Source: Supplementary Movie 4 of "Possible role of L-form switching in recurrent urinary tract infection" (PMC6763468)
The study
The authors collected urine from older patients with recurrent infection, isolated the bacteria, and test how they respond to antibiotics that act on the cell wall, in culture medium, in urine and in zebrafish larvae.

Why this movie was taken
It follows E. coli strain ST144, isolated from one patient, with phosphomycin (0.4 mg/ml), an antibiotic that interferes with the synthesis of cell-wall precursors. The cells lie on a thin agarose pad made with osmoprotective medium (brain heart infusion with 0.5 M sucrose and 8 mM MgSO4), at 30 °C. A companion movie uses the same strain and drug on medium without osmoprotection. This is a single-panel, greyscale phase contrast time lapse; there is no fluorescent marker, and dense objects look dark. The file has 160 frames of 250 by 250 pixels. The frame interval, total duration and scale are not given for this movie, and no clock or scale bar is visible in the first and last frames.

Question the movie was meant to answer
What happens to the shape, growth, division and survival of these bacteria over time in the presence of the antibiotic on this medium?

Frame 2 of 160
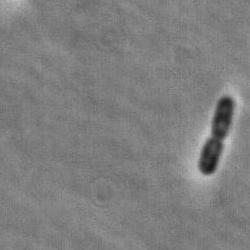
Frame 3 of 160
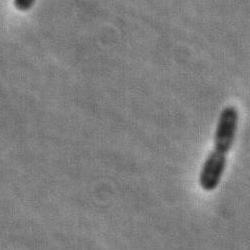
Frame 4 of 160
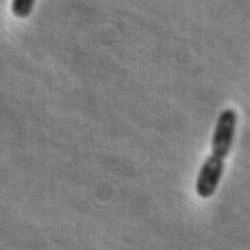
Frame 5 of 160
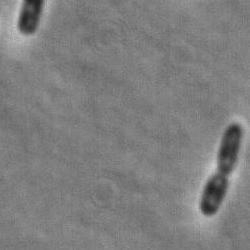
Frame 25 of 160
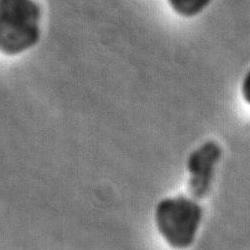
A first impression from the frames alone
The longer sister stops growing and pales beside the junction just as its sister bulges, so cytoplasm may have passed through an open septum. Seen: through frame 5 both sisters lengthen. By frame 10 the shorter sister is a large dense lobe, while the longer one is still a narrow rod, little or no longer, and paler in the half facing the junction. It bulges only at about frame 15, although sister, drug and medium are the same. Inference: if the constriction was still open when the first wall breach occurred, the bulge could have drained cytoplasm and relieved turgor in the longer sister. That would explain its growth stop, the one-sided paling and the delayed breach together. The notes treat the delay as simple asynchrony. Independent chance timing, focus and the bright halo of the bulge are the alternatives.

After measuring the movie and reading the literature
One sister stalls as its twin bulges
In this movie one of two attached sister bacteria stopped lengthening and paled near the join as the other bulged out of its wall under fosfomycin, a pattern seen in 2 of 3 such pairs, but these images cannot show whether its contents passed into the twin.

Whether cytoplasm passed between the sisters is untested: the files hold phase contrast only. The one available test, balance of loss and gain, came out against it.

Seen. Two sister E. coli cells, joined at a deep constriction, lengthen together until frame 5. At frame 6 the shorter one bulges from its far half. The longer one then stops lengthening: its outer pole to the junction is 39 to 51 px in frames 1-6 and about 50 px by eye afterwards. Its thresholded area is 818 px at frame 5 and 695 px at frame 10, while its sister goes from 818 to 1234 px. The part facing the junction pales from 46 to 25 levels; its outer end does not, 61 to 59. It bulges itself at frames 14-15. One correction: the inner end had been paling since frame 1 (76 to 43 by frame 6).

Drainage through an open septum should move density from one sister to the other. The loss is 11k and the gain 31k, but phase darkness beside a bright lobe is not mass. The lobe's halo rose by about 12-19 levels on its free side, nearly the size of the paling, yet the rod's own flanks changed by only about 5. Halo explains a part, possibly most.

A single rod at upper left, whose arm is surely continuous with its bulge, is a control. The arm pales beside the bulge and keeps a dark tip, as the longer sister does, but it narrows and is absorbed within about seven frames. The longer sister keeps its width, and its pale segment later darkens and separates as a small cell. Large drainage is therefore unlikely; small drainage is not excluded.

Across movies the stall and paling occur in 2 of 3 pairs with a first-bulging sister. In Movie 1 the sister pales from 83 to 50 while its twin swells, then recovers; its apparent shrinkage is partly a mask error. In Movie 2, without osmoprotection, the sister keeps growing and stays dark. In Movies 5 and 7 cells gave way at the constriction itself.

I judge ordinary asynchrony with halo most likely (45%), drainage possible (about 22%), then new-pole retraction and local tilt. The source paper's text and Fig. 4 do not discuss sister coupling. The nearest opened paper, PMC7991099, images the same conversion without comparing sisters in the passages read. What remains new is a coincidence in three pairs. Bleaching one sister of a YFP-labelled ST144 pair would decide it.

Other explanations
Open septum with drainage, about 22% (inferred). For: coincident timing in 2 of 3 pairs; in Movie 1 the sister loses 18k (40.3k to 22.4k) while the lobe gains 23k (57.4k to 80.5k), f42-49, but that sister sits in a rising halo and the mask is imperfect. A single rod bulging at its middle in Movie 4 shows that a continuous arm pales near the bulge (62 to 28 at 9-16 px, f6-10) with a dark tip (62 to 57), so a dark outer end does not refute drainage. Against: that arm also narrows (16.9 to 12.1 px, part halo) and is absorbed within about seven frames, unlike the upper sister; no balance in Movie 4; Movie 2 is negative.
Retraction or leak of the upper cell at its new pole, without passage into the sister, about 20%. For: dense content ends near 42 px with a pale stub to about 52 px in 0.5 M sucrose; reversible. Against: no membrane label.
Local tilt or lift by the swelling neighbour, about 13%. For: one-sided and reversible; the Movie 1 sister recovers as the lobe moves off. Against: outer width unchanged.

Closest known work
Nearest opened: PMC7991099 (passages), direct imaging of walled E. coli turning into L-forms, including fosfomycin; same conversion, but no comparison of attached sisters in the passages read. PMC8372035 (opened, passages): bulging and lysis of single E. coli under beta-lactams, with a turgor-balance model; same bulge step, other drug class, no sister pairs in the passages read. PMC9603335 (opened, passages): L-form switching time 114 (+/-75) min in 22 cells, which supports ordinary asynchrony. PMC13423804 (abstract only): division site prone to osmotic rupture without PBP1b; not exchange. PMC8418109 (abstract only): osmotic shock and constriction. Left as new: only the coincidence of one sister's stall and paling with the other's bulge, in 2 of 3 pairs. Cytoplasmic continuity before septum closure is general knowledge; the search for it gave no direct match.

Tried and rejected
Automatic junction finding fails from f7 (jumps 35-60 px), so integrated values use a hand-set junction. Gradient width is too noisy by bin to show a change. Integrated darkness is a weak test either way: the total is flat over f1-6 despite area growth and rises 26% over f5-10. Movie 1 shrinkage was narrowed to stalling and paling, because the f47 mask missed a piece. Equal outer-end paling as a refuter was rejected by the open-rod control. Gross focus change was rejected; local tilt was not.

